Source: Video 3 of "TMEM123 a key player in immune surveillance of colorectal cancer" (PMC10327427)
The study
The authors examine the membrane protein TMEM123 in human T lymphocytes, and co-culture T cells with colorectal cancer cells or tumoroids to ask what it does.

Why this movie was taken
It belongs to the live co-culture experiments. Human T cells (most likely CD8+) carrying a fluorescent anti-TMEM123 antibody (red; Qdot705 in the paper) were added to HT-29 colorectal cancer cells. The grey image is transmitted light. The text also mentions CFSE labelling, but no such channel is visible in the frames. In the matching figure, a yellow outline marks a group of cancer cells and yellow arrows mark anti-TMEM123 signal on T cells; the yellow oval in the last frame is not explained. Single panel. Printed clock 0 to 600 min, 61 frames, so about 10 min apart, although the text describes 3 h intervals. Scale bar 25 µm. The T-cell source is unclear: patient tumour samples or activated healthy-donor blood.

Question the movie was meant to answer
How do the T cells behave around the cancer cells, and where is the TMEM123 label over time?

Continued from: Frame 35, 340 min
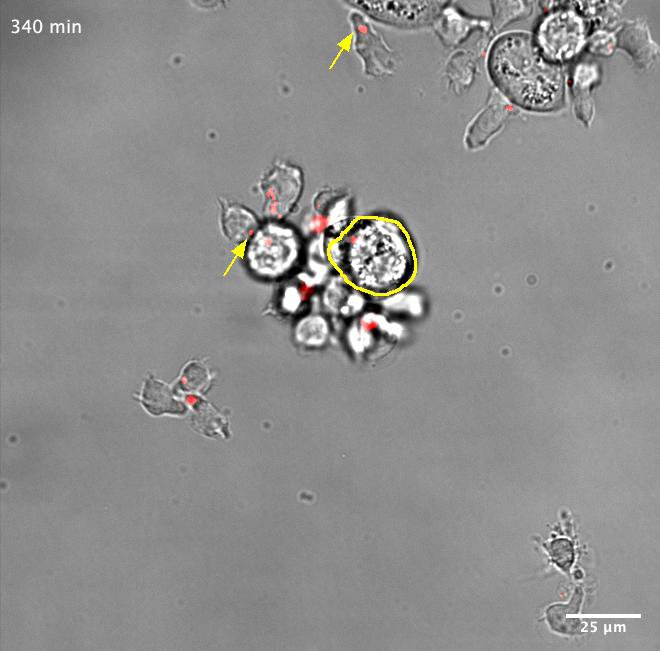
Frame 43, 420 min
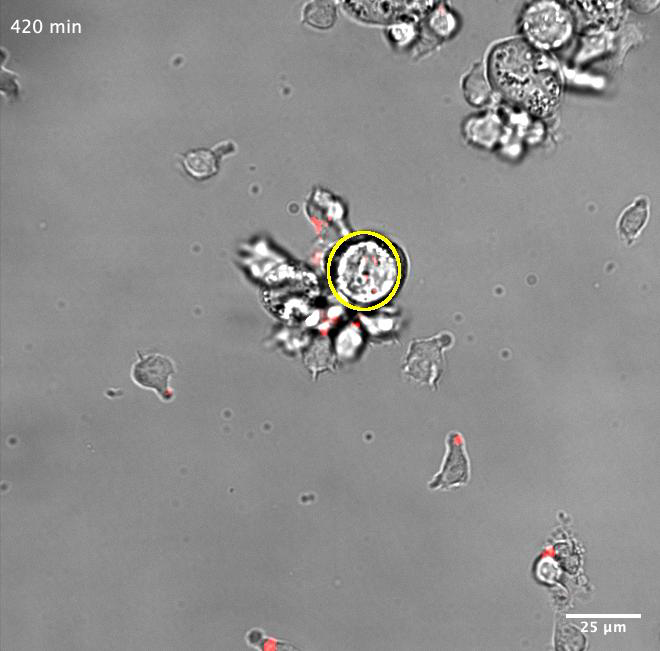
The T cells hold the outlined HT-29 cell by repeatedly re-gripping it. By 370-390 min they ring much of it, with TMEM123 foci successively at its upper, right and lower-right edges and bodies outward; by 420 min most have withdrawn to its left and lower sides. Tails probably detach and re-form adhesions, unlike a stable synapse.

The round cell beside the rosette is very probably the dislodged upper cancer cell. From 360 min it comes into focus as a granular sphere of about 18 µm, matching that cell, and it does not divide over some 100 minutes. By 420 min it looks dark and distorted, through overlying T cells or injury.

Another granular cell edge shows beneath the outlined cell at 350-390 min, so the missing third HT-29 cell probably persists there and lifts its partner out of focus. The outlined cell's bright, spherical look is therefore weak evidence of stress. TMEM123 specks over it could be overlying T cells, transferred membrane or antibody uptake; lysis isn't evident.

The trio has dispersed by 360 min. The spiky cell stays anchored while T cells touch and leave it, until at 420 min one rests against it with TMEM123 at the contact. The large neighbour loses its labelled T cells by 350 min, then gains a raised, unlabelled cluster by 420 min.

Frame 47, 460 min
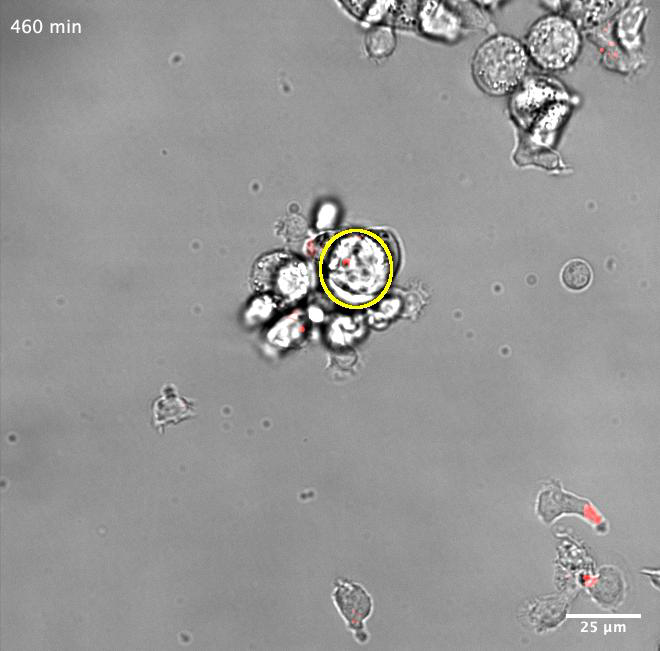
The T cells keep their tail-first grip on the outlined HT-29 cell, but visible TMEM123 at the contacts dwindles. At the upper junction, a T cell points its labelled end inward at 430 min; by 450 min a stalk spans from T-cell bodies to the same labelled spot, as expected of tethers stretched by crawling fronts. Below, T cells remain while the bright foci shrink to specks, perhaps through focus, internalisation or cell exchange.

The companion cancer cell looks round again from 430 min, so its distortion was probably overlying T cells. The crescent along the outlined cell's flank contains a row of granules like those of HT-29 cells, so it is probably the edge of the cancer cell beneath it, not a bleb or T cell. Shifting TMEM123 specks cross the outlined cell's coarse, vacuole-like interior, so stress is possible but lysis unproven.

Away from this tumour group, two T cells hold the anchored spiky cell by their tails from 430 to 460 min, with a TMEM123 hub where tails meet it. Tail-first adhesion is therefore not confined to cancer cells. The spiky cell's processes shorten, but its identity and health are unknown. At the large neighbour, two round cells lie where one kidney-shaped body had dominated, through division or separation of overlapping cells.

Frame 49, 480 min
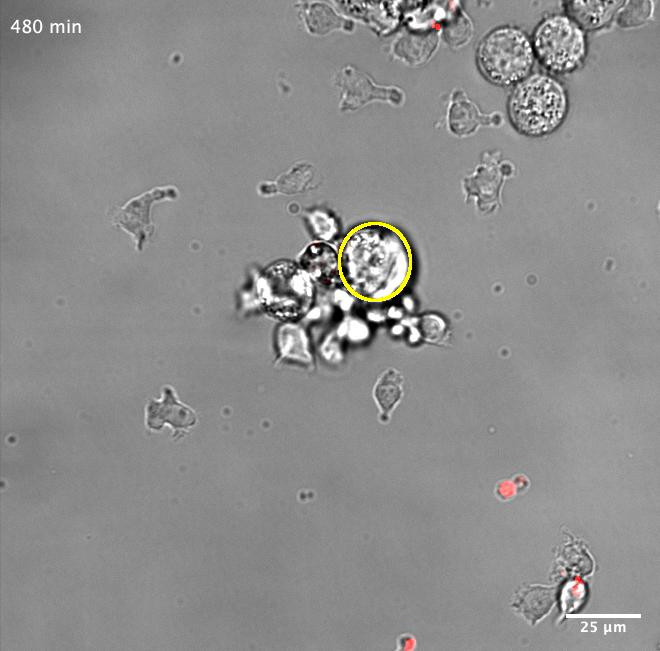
The T cells are letting go at the large neighbour and returning to search. By 470 min the raised cluster there has loosened into separate crawling cells, and by 480 min three round, granular cancer cells stand largely bare. That prolonged crowding therefore produced no visible lysis. Several free T cells now trail knob-tipped stalks without detectable TMEM123, so a uropod can form without visible label, through low expression, internalisation or poor labelling.

At the outlined HT-29 cell, a T cell at 470 min still holds a TMEM123 speck toward the tumour with its spiky body outward, but by 480 min bright contact foci are gone. A dark, granular sphere about 13 µm wide, faintly specked with TMEM123, lies between the cancer cells, with small bright beads below. These could be a dying cell and its blebs, or overlapping, defocused T cells; the victim, if any, is unclear.

At the anchored spiky cell, T cells stay tethered with TMEM123 at the contact, while a smooth bulge begins to swell from that cell's side. A strongly labelled sphere about 8 µm wide, with a small bead attached, moves nearly 50 µm in ten minutes without a visible carrier T cell, favouring a drifting fragment or dying cell.

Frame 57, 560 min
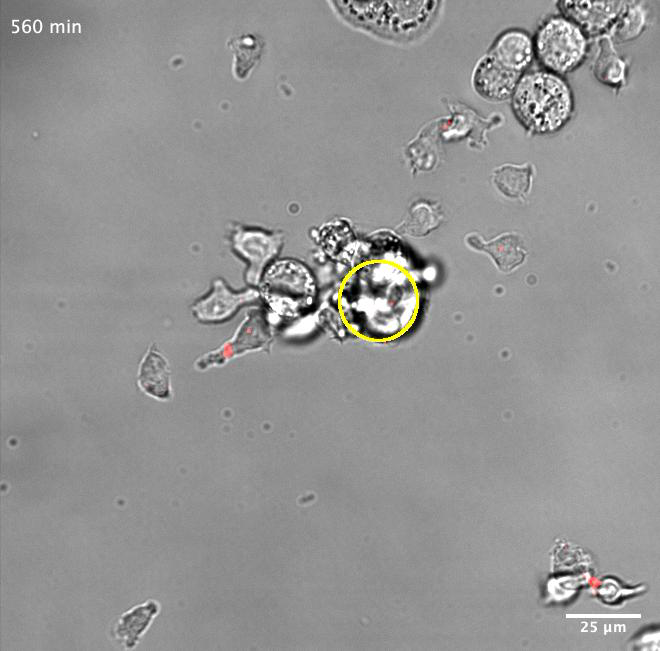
The T cells rebuild and then dismantle another tail-to-tail cluster at the tumour, while one nearby cell appears to be dying. Between 490 and 530 min their bodies fan out below the cancer cells around a bright TMEM123 hub. By 560 min that cluster has mostly gone, and two T cells point narrow necks at the companion cancer cell. A third does the reverse, front against the tumour and TMEM123 in its trailing tail, so contact does not require a labelled tail.

The dark sphere gains a TMEM123 rim at 490 min, becomes lobed by 520-530 min and beaded by 560 min. This fits apoptosis, with the rim being surface label, antibody uptake or adhering T cells. A boundary crosses the outlined cell at 490 min and a cancer cell slides out from beneath it by 510 min. Companion, outlined cell and this third cell account for the original HT-29 trio, so the dying body is more likely a T cell, or an unseen daughter or fragment; what killed it is unknown. By 560 min the outlined cell looks coarsely blotched, through stress or overlying T cells.

In the neighbouring group, one cancer cell of about 18 µm is replaced by 520 min by two of about 14 µm, one with a blebbing edge, suggesting HT-29 division. At the anchored spiky cell, T cells keep their TMEM123 hub as its bulge grows.

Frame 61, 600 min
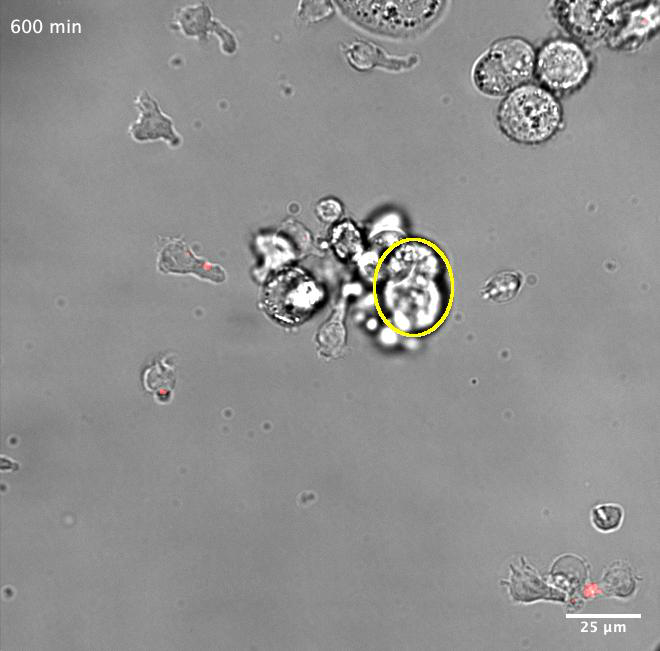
The T cells are mostly returning to patrol, while the outlined HT-29 material resolves into two joined lobes. It elongates by 570 min and shows a deepening cleft at 590-600 min. The edge of the cell that had slid out earlier is still visible beside the elongating body at 570 min, so that cell probably did not simply become one lobe. This leans toward late cytokinesis, but rolling of overlapping cells is not excluded. The lobes stay coarsely vacuolated, so stress remains possible, though neither bursts.

T cells leaving the companion cancer cell point ruffled fronts outward and trail TMEM123 in tails. At 600 min another stays tethered between the cancer cells by a thin, visibly unlabelled stalk, so adhesion need not involve detectable TMEM123. At the anchored cell away from the tumour, two T cells pull outward from opposite sides, with TMEM123 where one tail meets it. That cell is now a granular lump under a smooth dome about 13 µm across, as a swelling, dying cell might be.

The dark, lobed sphere persists among bright beads, consistent with death, but its identity and cause remain unresolved. The neighbouring pair presses into one oval yet keeps an internal boundary, which fits sister cells re-adhering after division, though overlap remains possible. Tumour killing remains unproven.

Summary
The T cells search by polarised crawling, with an actin-rich, ruffled front and a narrow tail (uropod) that usually concentrates TMEM123. Early visits to the HT-29 group were brief (0-40 min). From 60 min T cells stayed longer, and from 90 min a rosette docked at the tumour edge, its TMEM123-rich tails often meeting centrally and its bodies outward (200-260 min). Uropod adhesion probably links these cells while their fronts pull, letting clusters open, close and shift. One round cell, most likely a T cell, apparently divided by 270 min. From 310 to 420 min T cells wrapped around and re-gripped the outlined cancer cell, some holding targets tail-first (340 min). After 430 min visible contact label dwindled, although a hub briefly re-formed at 490-530 min; by 600 min most T cells had withdrawn. The three original HT-29 cells moved and overlapped, but three cancer cells could still be counted at 510-530 min. One smaller dark cell became lobed and beaded, probably dying; it is more likely a T cell than one of those three. A cancer cell in the neighbouring group probably divided (510-520 min). No tumour-cell lysis was proven.

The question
The movie answers this partly. T-cell behaviour is clear: patrol (0-40 min), sustained clustering at the tumour (90-420 min), then re-gripping and gradual release (430-600 min). TMEM123 lies mostly in tails of free T cells (160, 260 and 600 min), at junctions between T cells (260 and 340 min), sometimes where tails face cancer cells (340 min), and where tails hold an anchored, spiky cell away from the tumour (430-600 min). It is not a reliable contact marker: at 160 min no label is visible in the docked rosette, and at 600 min a T cell is tethered by an unlabelled stalk. Overlap and focus blur the exact interface. Without a death dye, control antibody or TMEM123-deficient cells, neither killing nor a TMEM123 function can be inferred. The antibody may not be inert: in other work, anti-TMEM123 (porimin) antibody damaged COS7 cells expressing the protein (PMC11393741).

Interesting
1. T cells join tail-to-tail away from the tumour (a pair at 40-60 min, a trio at 300-340 min, two of which may be recent daughters). In other work, uropods capture other leukocytes and mediate homotypic aggregation (PMC2276041), and ICAM-1/LFA-1 drives T-cell clustering in tumours (PMC6143661). Their tails also hold an anchored, spiky cell of unknown type, possibly dying, that appears at 290 min, so tail adhesion is not specific to cancer cells. I am confident of the arrangement, but not of TMEM123's role; bivalent antibody could contribute. Test with Fab fragments, tagged TMEM123, knockout cells and ICAM-1/LFA-1 blockade.

2. Tethered T cells apparently move cancer cells: the upper one shifts with the rosette by 160 min, swings about 20 µm by 290 min and is very probably the separate companion cell seen from 360 min. Pulling could loosen tumour cell contacts. I am moderately sure, since rolling in loosely attached cells could look similar. Test with 3D imaging, traction measurements and myosin inhibition.

3. Many late uropods lack visible TMEM123 (480-600 min), and sampled label area across the field falls from about 140-250 µm² at 210-300 min to about 25-55 µm² at 540-600 min. This could reflect internalisation or shedding of bound antibody, photobleaching, focus, or a changing set of cells. In the companion Video 4, whose second marker appears to outline the membrane, label sits largely inside the tail outlines, which fits internalisation. I am confident of the label-free tails, but unsure why. Test with endogenously tagged TMEM123, late re-staining and a pH-sensitive antibody dye.

